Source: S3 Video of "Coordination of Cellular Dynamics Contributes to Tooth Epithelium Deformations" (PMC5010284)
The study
The authors culture slices of embryonic mouse molar tooth germ, film them for days by confocal microscopy, and track single cells to relate cell behaviour to tissue shape.

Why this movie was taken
It shows the cell-tracking analysis of the epithelium. The explant is a 250-300 µm frontal slice of a molar germ from an E12.5-13.5 embryo, held in collagen gel. All nuclei carry H2B-EGFP (green); the Fucci probe Cdt1-mKO (red/orange) marks cells in G0/G1, so overlap looks yellow. Left: raw fluorescence with tracking overlay. Right: grey wire frame of the epithelium outline, drawn by hand along its border with the mesenchyme. Spots are tracked epithelial cells; lines are their trajectories, over 20 hours according to the caption. Lingual side is left. Stacks were taken every 30 min; the printed clock runs from 0 to about 4 days 11.5 h. Scale bar 50 µm. A colour bar is labelled Time.

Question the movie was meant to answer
How do epithelial cells move in different parts of the tooth germ, and how does the outline of the epithelium change meanwhile?

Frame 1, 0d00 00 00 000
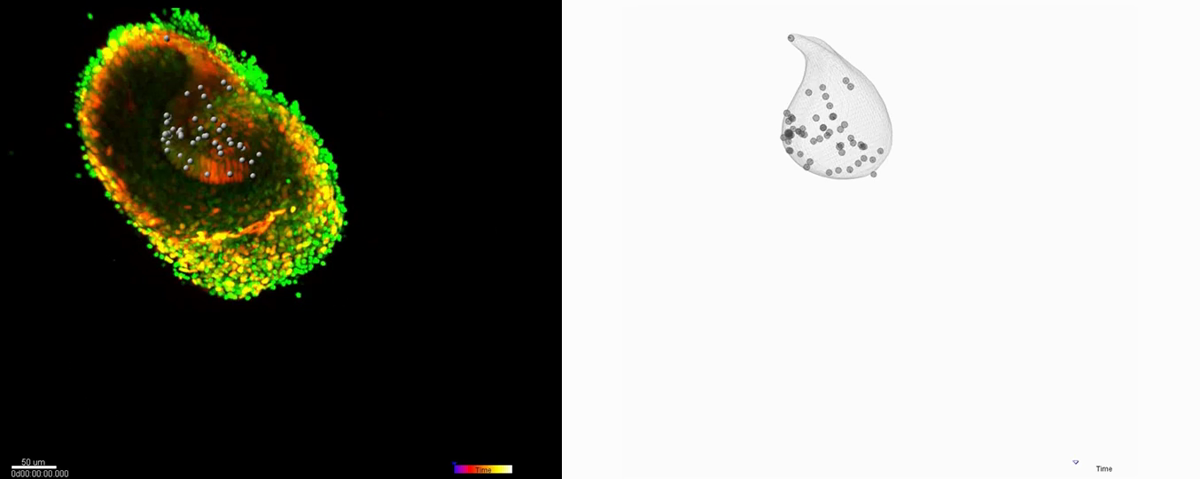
The epithelium of this molar germ is still a bud: a rounded body tapering into a narrow stalk, presumably toward the dental lamina, with a smooth convex base and no cervical loops. Around it lies dental mesenchyme, separated by the border the authors traced. In normal development, the two tissues exchange signals such as Shh, Fgf and Bmp, and the bud becomes a cap as its flanks grow down around the mesenchymal papilla. A primary enamel knot forms at the tip, where cells leave the cycle while neighbours keep dividing. Differential proliferation is one explanation for the folding; directed movement, cell shape change and mesenchymal pressure are others, and tracking tests how cells actually move.

At the start, a compact group of cells at the bud's base is strongly Cdt1-mKO positive, so these cells are in G0/G1. Their signal runs in parallel streaks perpendicular to the border, suggesting tall, palisaded basal cells. This is probably the forming enamel knot, though G1 status alone cannot prove it. The surrounding deep mesenchyme looks dim, partly perhaps from light loss in a thick slice, while the explant's rim mixes G0/G1 nuclei with H2B-EGFP-only nuclei. The tracked cells crowd the lingual flank, reflecting the authors' selection; no movement can be judged yet.

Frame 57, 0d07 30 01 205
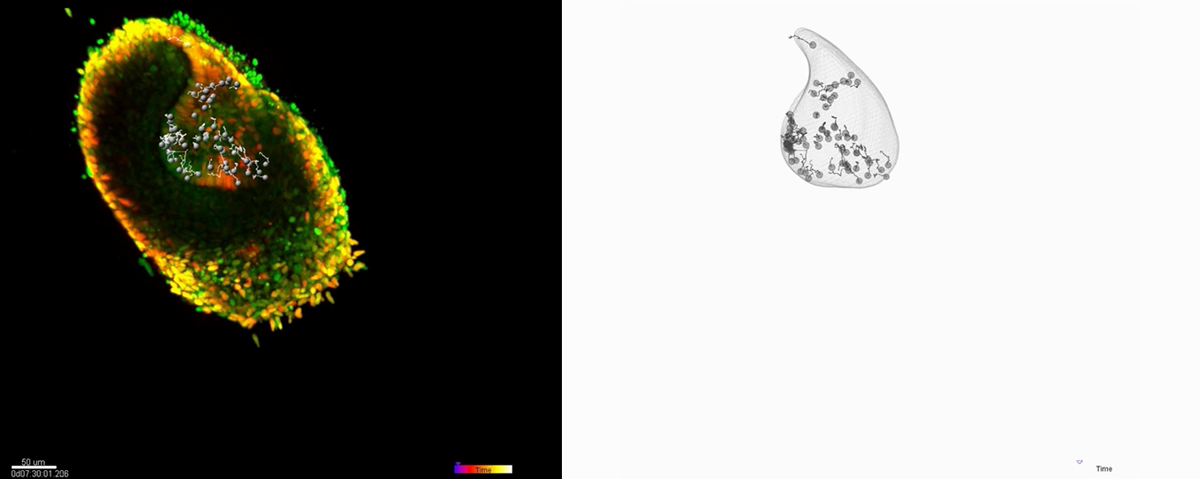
The bud is starting to reshape rather than simply enlarge. Its rounded base flattens and widens toward the buccal side, making a blunt corner there, while the whole outline grows modestly. No cervical loop has formed, so this is at most the beginning of the bud-to-cap transition.

The cells rearrange unevenly. Tracks on the lingual flank are short, tangled and stay near the border, whereas several at the base and buccal side run farther, some roughly perpendicular to the border. Because nuclei are tracked, these excursions may be nuclei shuttling within tall cells around division rather than migration, and explant growth adds some shared drift.

The G0/G1 group persists at the base but narrows from about 80 to 50 µm, mostly because its lingual part loses Cdt1-mKO. Those cells probably entered S phase, so G1 status at the start did not mean lasting arrest. The part that remains is still consistent with a forming knot.

At the rim, peripheral mesenchymal cells go from rounded to elongated and begin poking into the collagen from about 5 h, probably adhering and spreading after slicing. Many H2B-EGFP-only rim cells vanish, perhaps cells damaged by cutting.

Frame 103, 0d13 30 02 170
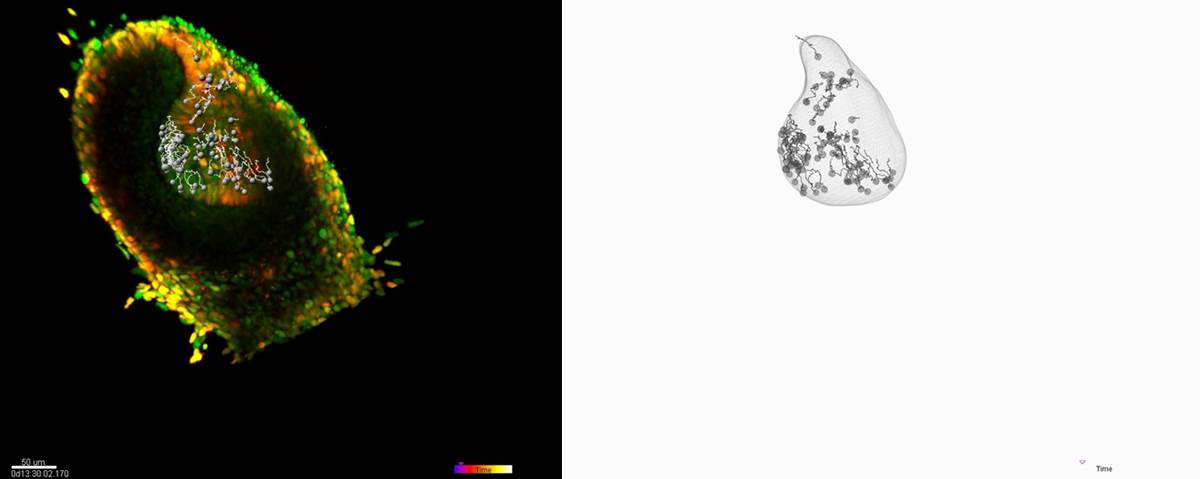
The bud is mainly growing deeper and broader, its base advancing about 20 µm while its width rises about 9%. Its base has rounded out again, so the flattening and buccal corner I noted did not last and were weak evidence of capping. No cervical loop has formed.

Cell behaviour is diverging by region. Nuclei at the buccal side and base leave longer paths that mostly run toward the advancing base, partly because the explant carries them along. Lingual nuclei knot up near the border, and a few near the lingual base loop back, as expected if nuclei shuttle in tall cells around division, though no mitosis is visible here.

The basal G0/G1 palisade persists, about 50 µm wide and slightly dimmer than before, beside lingual base cells that are now largely Cdt1-mKO-negative and so probably cycling. It may be a small non-dividing group held at the border while cells around it rearrange.

From about 9 h, peripheral mesenchymal cells leave the explant in strands, migrating into the collagen. The straight lower edge between two of these strands is only the limit of the imaged field, so it says nothing about cells pulling on the gel.

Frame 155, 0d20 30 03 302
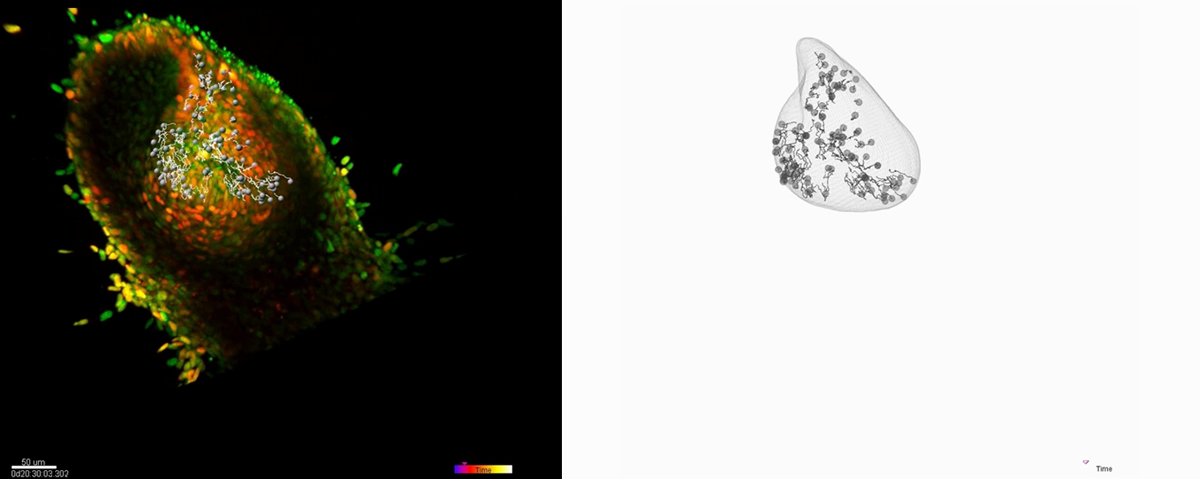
The epithelium is now broadening more than deepening. It gains roughly 15% in width with little change in depth, its base flattens again and the buccal side swells into a shoulder. A crease appears between the stalk and the lingual flank. This could begin capping, but no cervical loop hangs down and the outline is hand-drawn.

Cell paths fit this spread: buccal nuclei move outward and down toward the shoulder, while lingual nuclei stay tangled at their border. Growth pushing cells apart could produce this as well as active migration.

From about 16 h, Cdt1-mKO rises together in both tissues. Mesenchymal nuclei under the base form a crescent by 20.5 h, many lying parallel to the border, and the bud's interior and most of its base also turn Cdt1-mKO-positive, widening the G0/G1 stretch of base from about 55 to 125 µm. A companion optical section of this germ shows the same change nucleus by nucleus, so altered depth is an unlikely explanation. Many epithelial and mesenchymal cells have probably entered G0/G1 together; recovery from slicing or signals exchanged between the tissues could cause this. The original palisade no longer stands apart from its neighbours, which makes its identity as a knot less certain.

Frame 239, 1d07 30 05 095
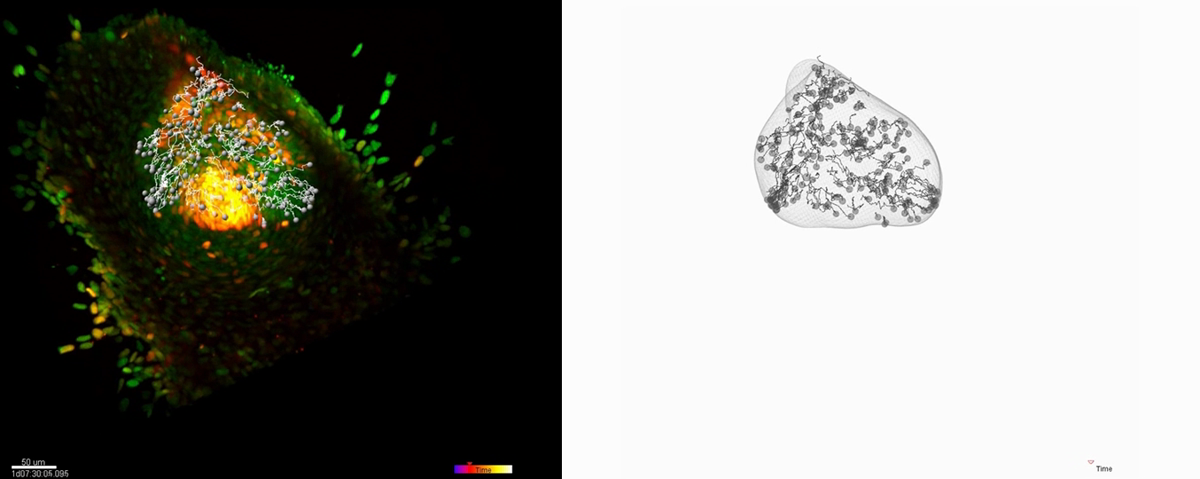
The epithelium now organises around a non-dividing centre, and this is the clearest sign of capping so far. From about 22 h, the lingual and middle base brightens with Cdt1-mKO, rounding into a compact dome by about 27 h. The buccal base loses Cdt1-mKO, so the shared G0/G1 phase resolves two ways: flanking cells probably re-enter the cycle while the centre stays arrested. This pattern strongly supports a primary enamel knot, reversing my earlier doubt. It takes in more than the original palisade, because it includes lingual base that was largely Cdt1-mKO-negative at 13 h. In mouse immune cells, high Cdt1 probe signal marks quiescent rather than cycling G1 cells (PMC3774768), so the brightness suggests prolonged arrest, though it saturates here.

The outline widens by about a quarter without deepening. Its base becomes flat to slightly dented between two corners, which are probably incipient cervical loops. Buccal tracks fan toward one corner, and lingual tracks now run down toward the other. Proliferation beside an anchored knot could push cells there, but active migration remains possible.

The mesenchymal G0/G1 crescent thins to scattered nuclei, so cells beneath the base paused in G0/G1 only transiently and most probably resumed cycling.

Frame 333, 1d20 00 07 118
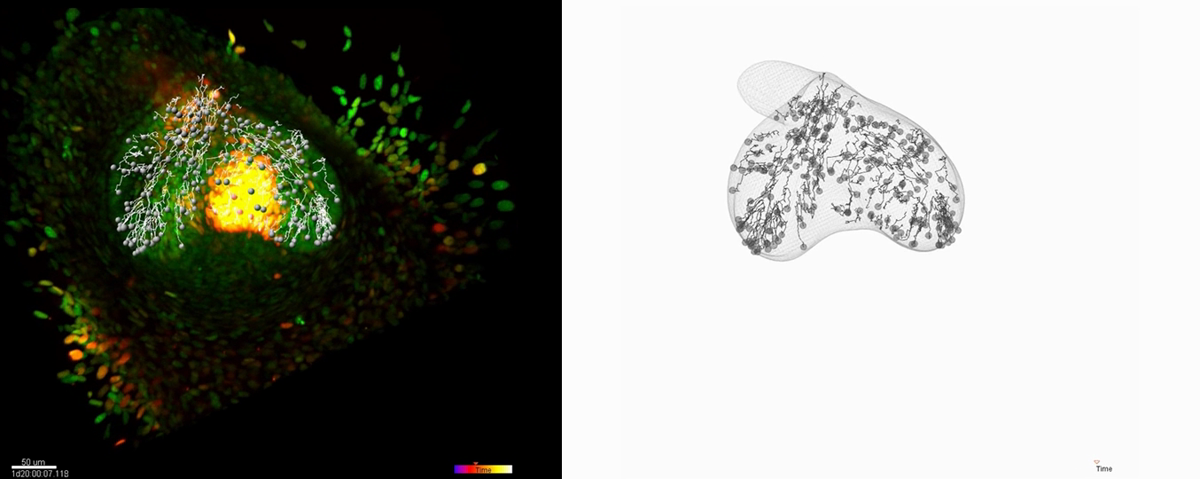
The bud has become a cap. Both corners I called incipient cervical loops now hang below the middle of the base, which starts to dent visibly at about 37 h and is clearly arched by 44 h. The loop tips descend roughly 30-40 µm while the centre barely shifts, so the concavity forms mainly by the flanks advancing past a held centre. Growth, papilla pressure or cell-shape change could drive this; in other molar explants, capping continues when proliferation is blocked and actomyosin suggests basal constriction beside the knot (PMC6761786).

The Cdt1-mKO-positive knot becomes sharply bounded and slightly taller at the arch, whereas loop cells stay largely Cdt1-mKO-negative, and many G0/G1 cells between stalk and knot disappear from view. This fits a quiescent knot, which in normal teeth secretes growth signals such as Fgf4 while not dividing itself. The stalk meanwhile becomes a rounded lobe on the cap's lingual side, still containing G0/G1 cells.

Lingual nuclei, formerly tangled, now leave long paths converging on the lingual loop; buccal nuclei fan around the flank. These are consistent with directed movement, proliferative pushing or both. The knot also shifts buccally within the cap, probably as the lingual side expands more. Beneath it, mesenchymal nuclei lie in concentric arcs, few of them Cdt1-mKO-positive, so the forming papilla probably keeps cycling.

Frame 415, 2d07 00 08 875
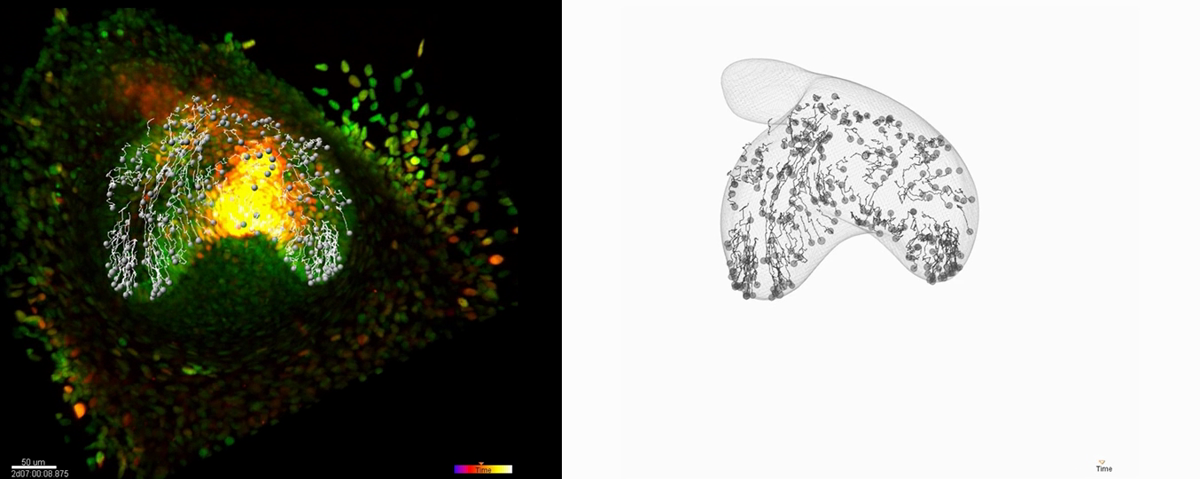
The cap is deepening as both cervical loops grow down around the papilla. Over 11 h their tips descend roughly 40 µm while the arch stays nearly fixed, so the concavity about doubles in depth, with only about 10% more width. This supports flank growth past a held centre.

The two sides differ. Lingual nuclei leave long, nearly parallel paths toward the loop tip and separate into outer and inner streams around a sparser core, probably future outer and inner enamel epithelium. Buccal loop nuclei form a tighter, more tangled cluster.

The G0/G1 domain no longer stays sharply bounded: from about 48 h it extends toward the stalk, and later Cdt1-mKO-positive cells spread along its buccal flank. Neighbours probably stop cycling, though knot cells may also be displaced. General brightening could exaggerate this, but both loop tips remain largely Cdt1-mKO-negative.

Beneath the arch, papilla nuclei form a denser, mostly Cdt1-mKO-negative dome, consistent with continued cycling and condensation.

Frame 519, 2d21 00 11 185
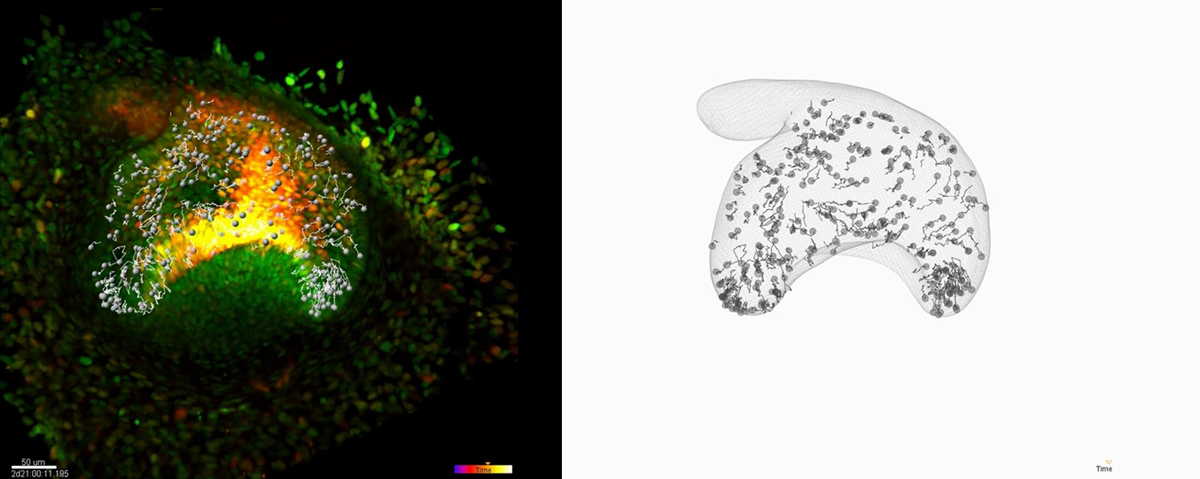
The buccal cervical loop is catching up with the lingual one, and the inner epithelium is probably leaving the cycle outward from the knot. The buccal tip descends about 37 µm and the lingual tip about 18 µm, so the two reach the same level. The arch itself sinks about 10 µm, so the buccal loop gains roughly 25 µm past it while lingual downgrowth nearly pauses. The tips also move about 25 µm farther apart, and the peaked arch opens into a broad curve. Nuclear paths agree: the long parallel lingual streams give way to short, tangled tracks, while paths near the arch run more sideways. A shallow band of traced epithelium appears below the arch, perhaps the start of a wall behind the papilla.

From about 2d11 h, strong Cdt1-mKO signal spreads along the arch, farthest lingually, as a band of tall, palisaded cells. In place, G1 lengthening is likely, though sideways displacement of knot cells could contribute; either way, this domain no longer marks the knot alone. A patchier G0/G1 column persists toward the stalk, possibly an enamel cord, beside a sparse lingual core resembling early stellate reticulum. Loop tips remain largely Cdt1-mKO-negative, so they probably keep proliferating, as does the broadening papilla.

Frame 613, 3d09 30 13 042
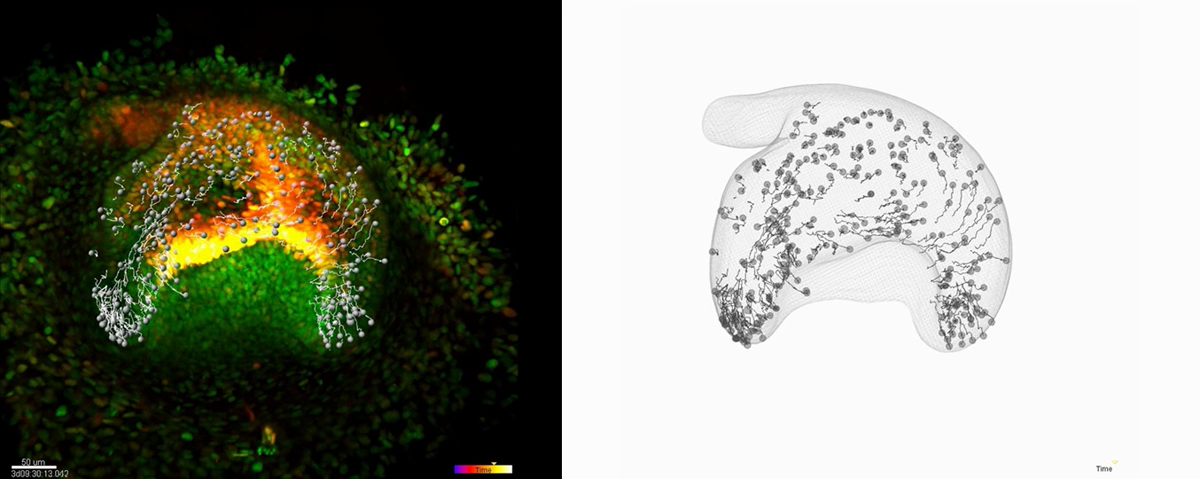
The cap is heading toward an early bell: both flanks are growing down past a held roof. Over 12.5 h both loop tips descend by about 35-40 µm while the arch and top of the cap barely move, making the concavity about 50% deeper with only about 7% more width. The lingual loop thus resumes after its pause, whereas the buccal loop keeps the pace it already had. The traced surface behind the papilla now reaches about 65 µm below the arch, more than half the cavity's depth, so the loops may be joined by a continuous wall.

The side walls steepen beneath a broad roof, and the buccal flank bulges. Buccal loop nuclei, formerly tangled, now string out toward the tip; lingual paths lengthen again toward theirs, while buccal flank paths fan outward. Proliferative pushing fits, but the tracks cannot exclude active migration.

From about 3d01 h, strong Cdt1-mKO signal spreads buccally, making the roof a nearly continuous, sharply bounded G0/G1 band. Inner enamel epithelium probably lengthens G1 there, while both loop tips remain largely Cdt1-mKO-negative growth zones. The column toward the stalk persists. The papilla fills the deeper cavity, still mostly Cdt1-mKO-negative; its brighter H2B-EGFP could reflect denser cells or clearer imaging.

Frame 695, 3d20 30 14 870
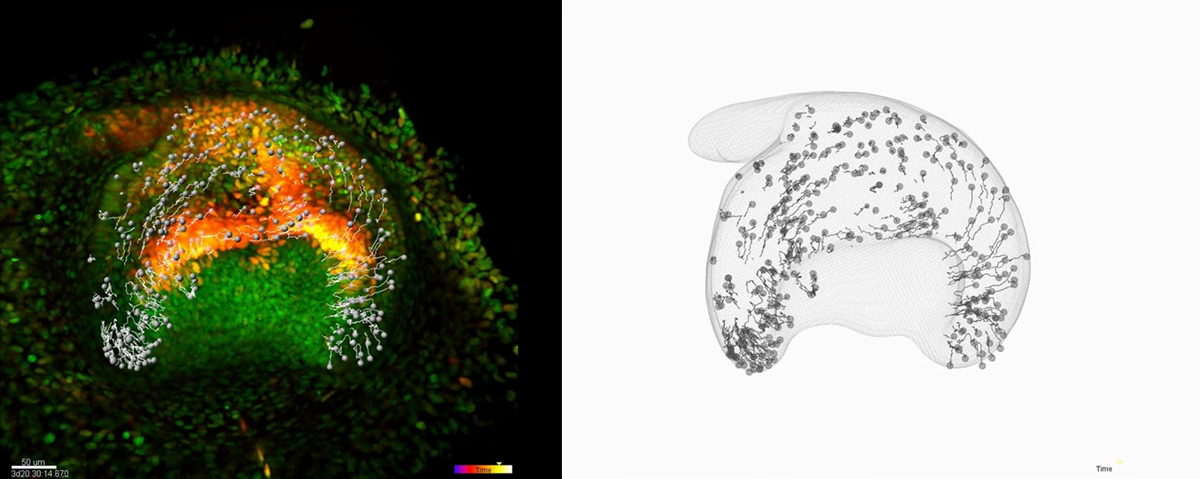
The tooth germ is moving further toward an early bell as its cavity deepens and its buccal side bulges. The lingual tip descends about 30 µm and the buccal tip about 18 µm past a nearly fixed arch, deepening the cavity by roughly a quarter, less than before. The cap widens about 8%, mostly buccally, and buccal nuclei now leave long outward paths even in the loop, whereas lingual tip nuclei stay clustered.

The inner enamel epithelium still extends its G0/G1 domain down the buccal arm. Both tips remain largely Cdt1-mKO-negative, although the lingual one is dim in both markers and so hard to read. Over the lingual roof, the double-positive palisade thins and a Cdt1-mKO-dominated layer thickens toward the sparse core, possibly stratum intermedium. Falling H2B-EGFP signal could also reflect imaging depth.

From about 3d15 h, Cdt1-mKO-positive nuclei show along the cavity roof. They first hang from the basal edge of the palisade, without a clear border between them, so they may be basal epithelial nuclei in a tilted plane. Outermost papilla cells leaving the cycle, perhaps early odontoblast precursors, are the alternative. The deeper papilla remains mostly Cdt1-mKO-negative.

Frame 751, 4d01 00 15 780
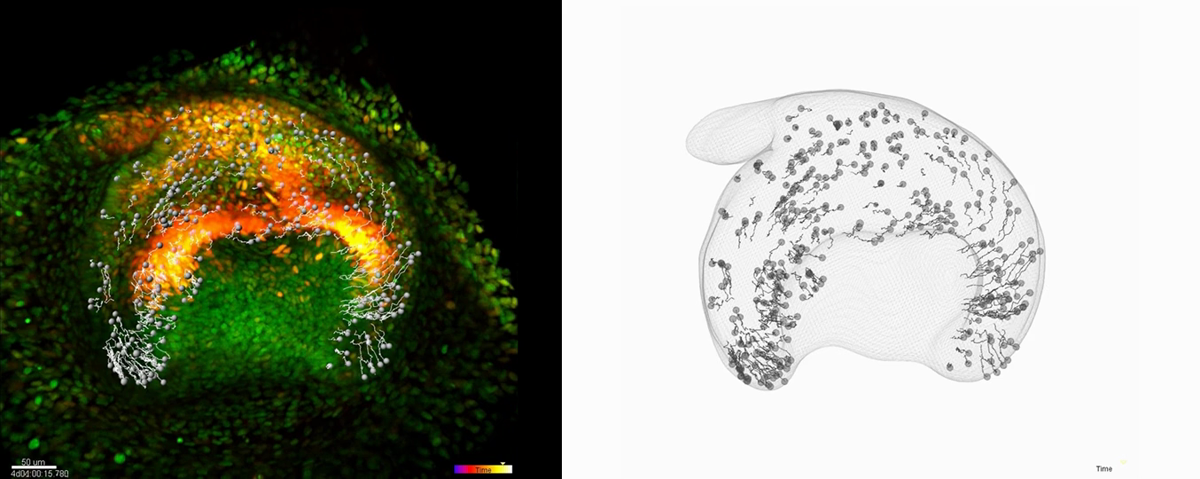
The inner enamel epithelium continues to leave the cycle from the roof down both arms, while the cervical loops lengthen. Strong Cdt1-mKO signal now reaches farther down the lingual arm, where a tall, double-positive palisade brightens opposite the buccal one. The mid-roof stays thinner and dominated by Cdt1-mKO. Both tips remain largely Cdt1-mKO-negative, so they probably still supply new cells, though the lingual tip is dim in both markers.

The tips descend about 15 µm as the arch rises slightly, deepening the cavity by roughly 15%. The germ also widens by about 6%, mainly because the buccal flank moves out about 17 µm. Buccal arm nuclei leave sideways tracks, mostly ending on the outer side. This fits an outward-moving flank better than shuttling alone, while lingual nuclei stay packed toward their tip.

Beneath the roof, the Cdt1-mKO-positive nuclei are about as numerous but now lie scattered some 15-30 µm below it, across a dim gap that opens as the roof's lower edge lifts. Because they started against the palisade, they may still be basal epithelial nuclei seen obliquely, or in the wall behind the papilla; papilla cells in G0/G1 are equally possible. They do not line the border, as odontoblast precursors should.

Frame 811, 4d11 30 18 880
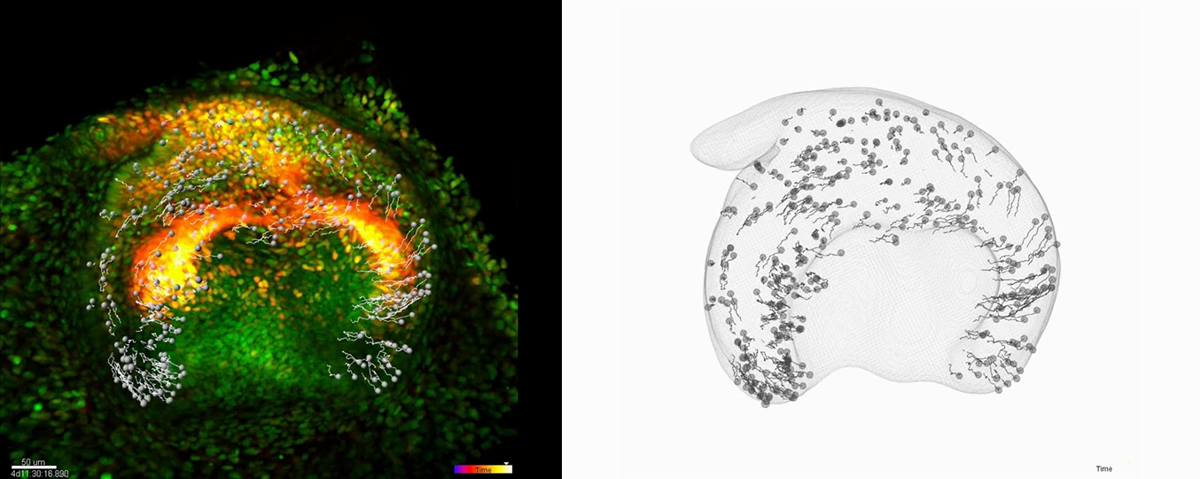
The germ is still progressing toward an early bell, with the buccal arm swinging outward as both cervical loops lengthen. The loop tips descend roughly 15-19 µm past a nearly fixed arch, and the buccal flank moves out by a similar amount, so the papilla cavity becomes both deeper and wider. Buccal nuclei leave long sideways paths, now even within the loop, while lingual loop nuclei stay packed toward their tip. Papilla expansion may push the buccal arm outward, although epithelial growth or migration could do the same; in later molar explants the papilla instead holds the loops by tension (PMC12079774).

The inner enamel epithelium's G0/G1 domain thickens and brightens along both arms but still stops short of the largely Cdt1-mKO-negative tips, of which the lingual one remains dim in both markers.

Cdt1-mKO-positive nuclei roughly double in number in the upper papilla, most clearly from about 4d06 h. They could be papilla cells lengthening G1 near the inner enamel epithelium while deeper ones keep cycling. However, the traced epithelium behind the papilla now spans most of the cavity, and a companion section of this germ shows far fewer such nuclei, mainly beneath the mid-roof. Some may therefore be epithelial nuclei in another plane. Their scatter still argues against calling them odontoblasts.

